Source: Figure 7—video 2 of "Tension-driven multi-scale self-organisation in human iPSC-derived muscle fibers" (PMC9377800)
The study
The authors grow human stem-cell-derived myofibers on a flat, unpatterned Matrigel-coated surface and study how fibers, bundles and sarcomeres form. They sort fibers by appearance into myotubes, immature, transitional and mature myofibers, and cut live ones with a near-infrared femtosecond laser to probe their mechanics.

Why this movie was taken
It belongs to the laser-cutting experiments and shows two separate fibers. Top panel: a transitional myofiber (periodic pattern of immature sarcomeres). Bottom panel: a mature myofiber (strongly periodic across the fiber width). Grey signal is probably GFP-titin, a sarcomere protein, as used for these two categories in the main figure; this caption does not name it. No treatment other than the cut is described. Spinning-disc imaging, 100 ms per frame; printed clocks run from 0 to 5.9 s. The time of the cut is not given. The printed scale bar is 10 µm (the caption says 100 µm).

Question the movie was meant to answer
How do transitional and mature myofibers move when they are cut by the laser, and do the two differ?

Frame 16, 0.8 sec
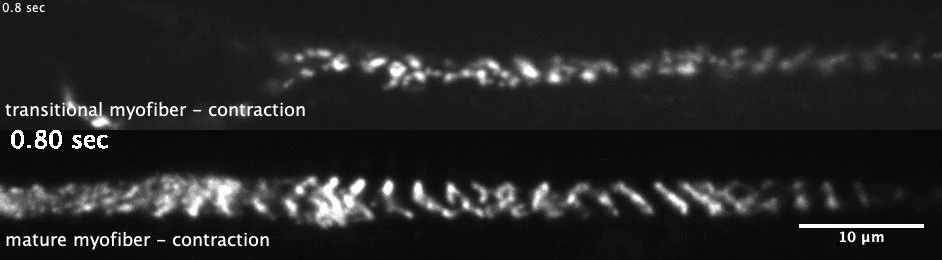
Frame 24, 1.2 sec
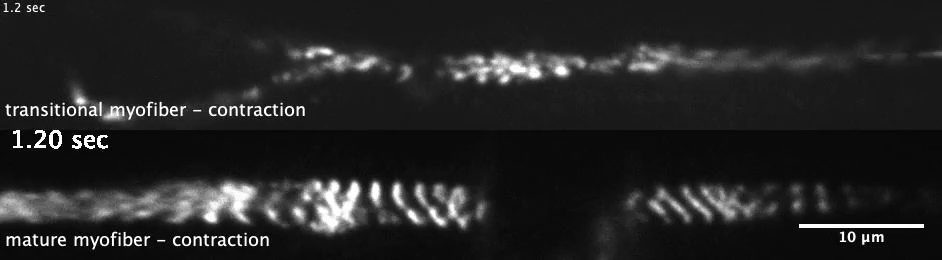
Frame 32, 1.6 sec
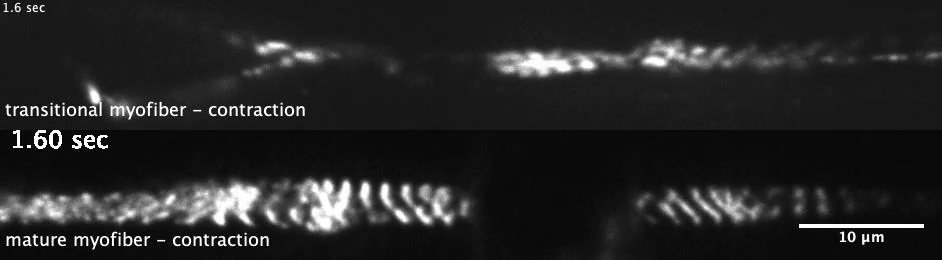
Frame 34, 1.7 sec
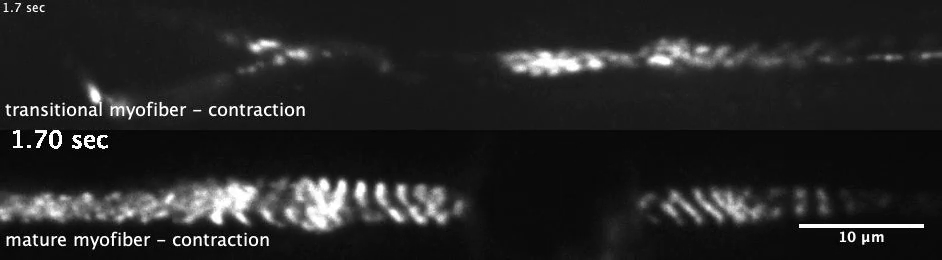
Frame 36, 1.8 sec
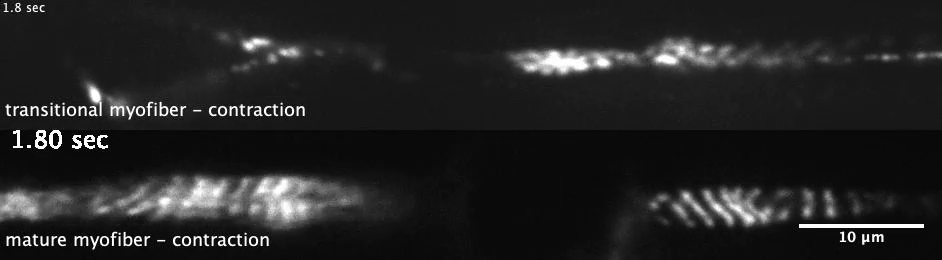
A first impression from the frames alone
Shortening spreads outward from the wound and pulls distant titin inward before the stump reverses and retracts. Seen: just after the cut at clock 1.0 s the gap opens only 2-3 µm while distant titin moves toward the wound. By the earlier notes' measurements, the fastest inward motion travels outward at roughly 50-120 µm/s. The second large titin clump first moves about 3 µm toward the wound and then, from about 1.3-1.5 s, away from it for the rest of the movie. Established: passive recoil should carry material away from a cut, and calcium can activate myosin. Inference: the wound launches an activation wave that shortens successive sarcomeres. The reversal would mark the moment when the wound end lets go and the far attachment wins. A partly cut fiber that still carried load for about 0.3 s would also explain the order of events.

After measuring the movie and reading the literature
Cut muscle fibre contracts outward before recoiling
In one laser-cut human muscle fibre grown in a dish, the part next to the wound shortened first and pulled in and stretched the parts further away; these shortened in turn over about 0.4 seconds, and only then did the stump pull away from the wound.

What cannot be tested here comes first: calcium and myosin were not imaged or blocked, and the completeness of the cut is not visible. The full sequence is seen in one stump of one fibre.

A muscle fibre under tension should spring away from a cut. This transitional fibre first does the reverse. Every 0.1 s image is stored twice, so the event spans six or seven real images. Before the cut the fibre is still, and the tracker recovered imposed motions. In the laser frame the whole right stump creeps inward, at up to 2.2 µm/s. In the next 0.1 s the region 6-14 µm from the wound shortens sharply, to 0.69 at most, while segments beyond are stretched by 4-8%. Then those shorten in turn. The fastest inward motion, about 15 µm/s, moves from 14 to 35 µm in 0.3 s and hardly weakens, though its travel slows from about 120 to 32 µm/s. A reversal follows it outward. The gap grows only from 2.0 to 3.2 µm between 1.1 and 1.3 s, then opens quickly. On the left a bright spot goes 2.2 µm inward and back.

Distant inward motion above 3 µm/s occurs in 3 of 9 fibres over three movies: both fibres here and the line-cut mature fibre of video 1. Its peak travels outward in 3 of their 5 tracked stumps; in the other 2 it lies at the far edge early, which does not support a wave. Clear stretch ahead occurs in 1 of 5. An immature stump also moves inward at 1.4 µm/s for one frame, so weak inward motion alone proves little. Video 3 gave no clear case.

Opposite directions on the two sides exclude drift, and passive recoil has the wrong sign. In simple rod models with the same free strength profile, simultaneous contraction reaches R2 0.897 and a moving onset 0.97-0.98. That favours spread for this stump, without separating constant speed from diffusion-like slowing; some fitted values sit on their bounds. The models also need a wound end that resists at first.

The authors report active contractions after cutting, cite laser-induced calcium release, and plot this fibre's kymograph, but the passages read do not describe spread, stretch or reversal. Weitkunat 2017 saw laser-triggered calcium rise and inward movement of fibre ends in Drosophila; Hayashi 2025 saw stretch before shortening in frog muscle, far faster. What is new is the resolved order of events. One caution follows: the mature line-cut fibre in video 1 of the recoil series also moves inward; whether it entered the recoil fits is unknown.

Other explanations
1. Simultaneous contraction, stronger near the wound, with drag and elasticity delaying distant motion: about 22%. For: small motion along the whole stump in the laser frame; in 2 of 5 stumps the inward peak is at the far edge early; still R2 0.897. Against: a free strength profile did not close the gap to 0.97-0.98.
2. Local contraction only, distant shortening being passive recoil after release: about 8%. For: R2 0.80. Against: worse fit; segments still moving inward already shorten at 1.1-1.3 s.
3. Passive recoil alone: under 2%. Wrong direction; R2 0.15. Note that video 1 immature right stump moves inward 1.4 µm/s for one frame, so a little inward motion can occur in a fibre that mainly recoils.
4. Spontaneous twitch coinciding with the cut: about 2%; it begins in the laser frame.
5. Stage shift, focus or tracker error: under 1%.

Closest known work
Nearest: PMC5399620 (Weitkunat 2017; opened, passages). Laser nano-lesions in Drosophila muscle raise calcium and move both fibre ends inward once immature myofibrils exist. Same: laser-triggered contraction pulling distant material in. Left as new: order along the fibre, speed, stretch ahead, then reversal, in a human fibre.
PMC12143780 (Hayashi 2025; opened, passages): in frog muscle, nerve-triggered local contraction first stretches farther fibre, which then shortens. Same mechanical order; different trigger and far faster (5.35 m/s).
PMC8177425 (opened, passages) and PMC6403391 (not opened, abstract): femtosecond Z-disc ablation in heart cells; no such spread in what was read.
PMC5756430 (opened, keyword passages): calcium handling in iPSC muscle; no wound wave found.

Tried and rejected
Rejected: passive recoil; stage shift, focus, tracker error; a moving onset with a fully free end. Not established: constant speed. Narrowed after recount: I first called the immature fibre free of inward motion; it has 1.4 µm/s for one frame on one side. Stretch ahead does not clearly generalise. Some video 3 windows near the cut are mistracked, and the mature fibre's jerks at 1.7-1.8 and 2.5-2.6 s hit the search limit; neither was used.

